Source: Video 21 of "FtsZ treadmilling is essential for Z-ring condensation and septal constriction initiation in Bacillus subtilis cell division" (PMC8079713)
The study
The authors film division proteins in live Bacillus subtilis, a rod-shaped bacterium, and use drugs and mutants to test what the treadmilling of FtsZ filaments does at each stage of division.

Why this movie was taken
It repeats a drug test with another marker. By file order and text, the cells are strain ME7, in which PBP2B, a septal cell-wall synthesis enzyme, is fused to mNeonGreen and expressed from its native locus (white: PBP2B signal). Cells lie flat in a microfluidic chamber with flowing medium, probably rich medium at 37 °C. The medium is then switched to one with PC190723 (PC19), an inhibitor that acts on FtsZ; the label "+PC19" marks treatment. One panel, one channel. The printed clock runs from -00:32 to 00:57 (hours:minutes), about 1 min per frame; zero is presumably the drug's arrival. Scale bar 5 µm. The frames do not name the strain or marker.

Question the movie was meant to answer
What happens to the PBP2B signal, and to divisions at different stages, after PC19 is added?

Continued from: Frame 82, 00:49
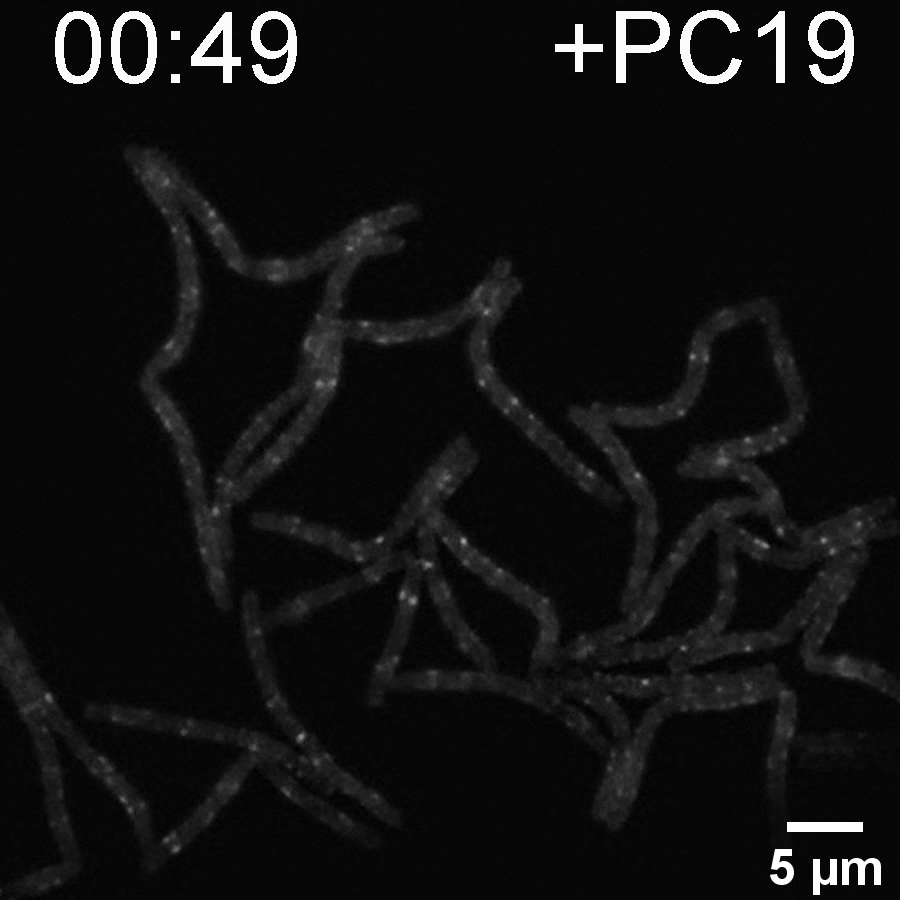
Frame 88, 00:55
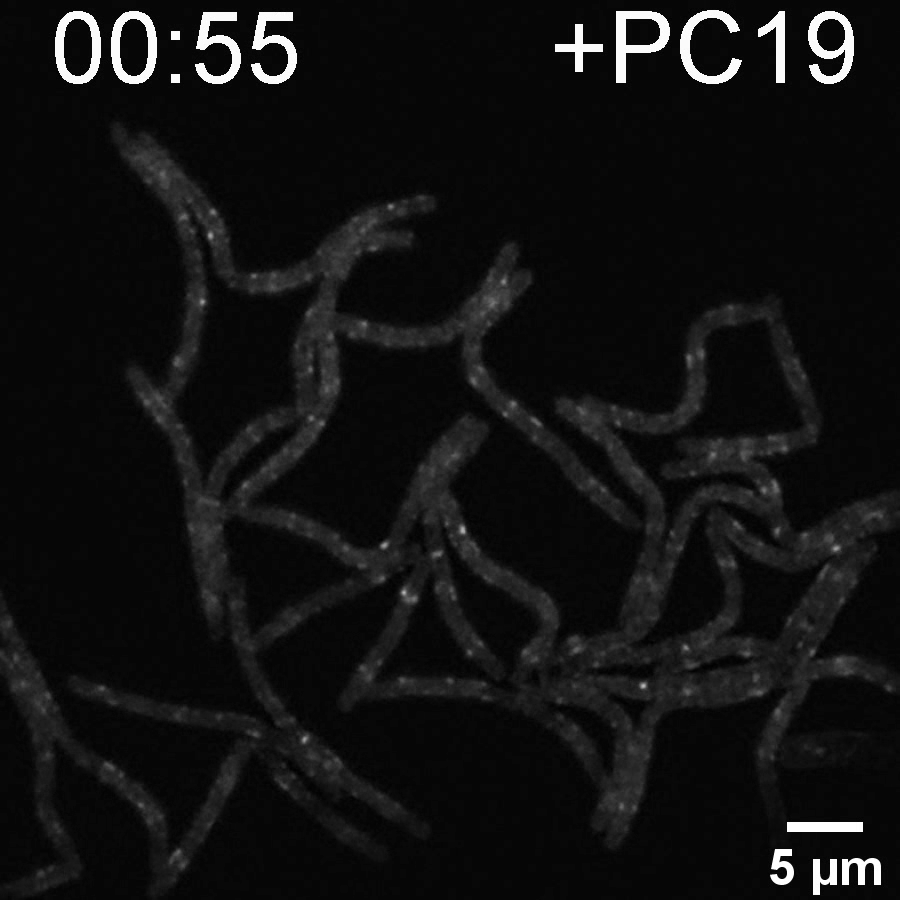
The cells keep growing without closing a ring, but at two neighbouring sites PBP2B now holds an orderly arrangement across the cell. In the short inner rod of the left chain's lower arm, the pair that formed at about 00:48 persists, and enzyme partly bridges its two spots by 00:55; it stays about as wide as an unconstricted ring. In the adjacent middle rod, the long-lived spot spreads into a thin line crossing the cell at about 00:51–00:53 and keeps it to 00:55, with little change in brightness. This is the site I had called stalled, so its enzyme has been held there for some 40 minutes. Both could be clusters trapped on stabilised FtsZ, or slow divisions that have yet to constrict.

Separation stays active. The sharp corner in the left chain's long upper arm opens between 00:52 and 00:53, and one new pole slides past its sister. The sudden release after gradual bending suggests that growth had loaded a junction whose wall hydrolases had nearly cut through. Almost an hour into treatment, the cells still separate at older septa while making no clear new ones.

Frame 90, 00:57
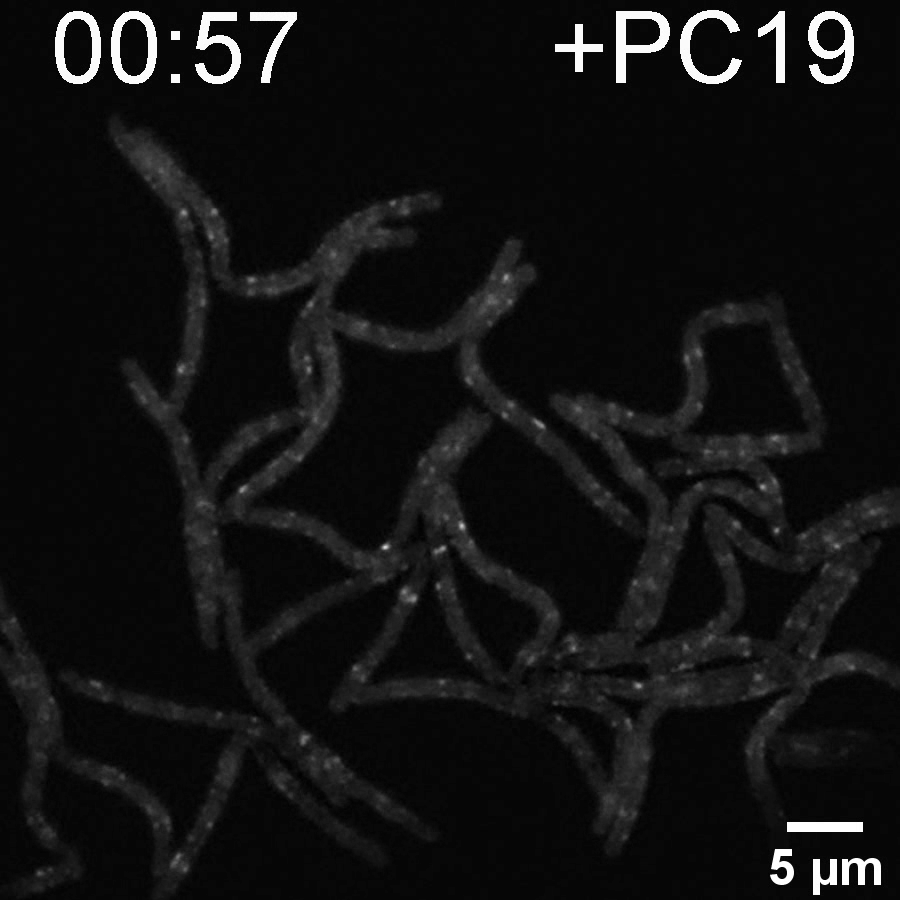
The cells end the recording still growing but without a closed division ring, and these two minutes bring only small changes. PBP2B continues to shift among clusters: in the right-hand rod of the uppermost chain, one spot brightens into a short streak that runs along the rod rather than across it, so it is not an aligned ring. The thin line across the left chain's middle rod holds and is slightly brighter at 00:57, and the neighbouring rod's pair persists without narrowing. The movie stops too soon to show whether either ever divides.

Taken together, septa under way and most sites that already held a PBP2B pair at time zero closed after PC19, while sites that appeared later did not. This fits FtsZ treadmilling being needed to condense a new ring and start constriction, but becoming dispensable early in the life of a site. Continued elongation and separation argue against general growth failure as the cause.

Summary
These Bacillus subtilis cells divide by growing a cross-wall inward; FtsZ organises the site and PBP2B crosslinks its peptidoglycan. Before drug (-00:32 to 00:00), paired PBP2B spots, the ring seen side-on, closed from full width to dots within about 10–15 min. The dots then vanished, presumably as septa sealed, and PBP2B gathered at the next sites, often before the old septum had let go. After PC19, known to arrest FtsZ treadmilling (PMC10994842), septa under way kept closing and releasing PBP2B, and so did most sites that held only a faint pair at time zero, the last by about 00:30. One did not: the uppermost chain's outer right-hand pair gained PBP2B but broke up without narrowing. Sites that appeared later gave spots, ragged bands or short-lived pairs, and none clearly closed by 00:57. The rods meanwhile lengthened and older junctions opened, so growth and separation continued. Probably stabilised FtsZ holds PBP2B locally but cannot condense into a new ring.

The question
The movie answers this clearly for PBP2B and partly for the mechanism. Bright bands and dots at time zero close and disappear. Of nine sites with a wide PBP2B pair at 00:00, eight also close, including three that first appeared within two minutes of the drug; these took about 28–31 min from appearance to release, against 16–22 min for septa completed before it. Slower closure fits PBP2B moving more slowly, but still moving, under PC19 in other work (PMC10994842), though the pre-drug window favours fast septa. Sites assembled after about 00:02 fail, leaving scattered PBP2B at 00:31, 00:43 and 00:57. The pattern fits treadmilling being needed to assemble a site and dispensable soon afterwards, but the movie shows neither FtsZ motion nor wall synthesis, and has no untreated field over the same hour to exclude crowding or light damage.

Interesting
First, recruiting PBP2B may not commit a site. At 00:00 the uppermost chain's outer right-hand pair was as wide and bright as pairs in the lowermost and right-hand chains, yet only those closed. The abortion is clear, its cause uncertain. Imaging FtsZ, PBP2B and a short wall-label pulse together would show whether ring condensation or the first septal wall marks commitment.

Second, some late sites hold PBP2B for a long time. In the left chain's middle rod, a weak band from about 00:12 became a spot, brightened by 00:43 and was a thin crossing line at 00:51–00:57; a neighbouring rod held a full-width pair from 00:48. They could be enzyme trapped on stabilised FtsZ, or slowly maturing septa; I am unsure which. Longer filming, drug washout and FtsZ colocalisation would help.

Third, diffuse PBP2B along the rods becomes brighter during treatment, while mean signal per cell area stays nearly flat until about 00:37. Enzyme released from septa might therefore enlarge the membrane pool without much new protein. I have low confidence, because the septal dots saturate, and overlapping cells or autofluorescence could contribute. Total fluorescence per cell length, with untreated and unlabelled controls, would test this.

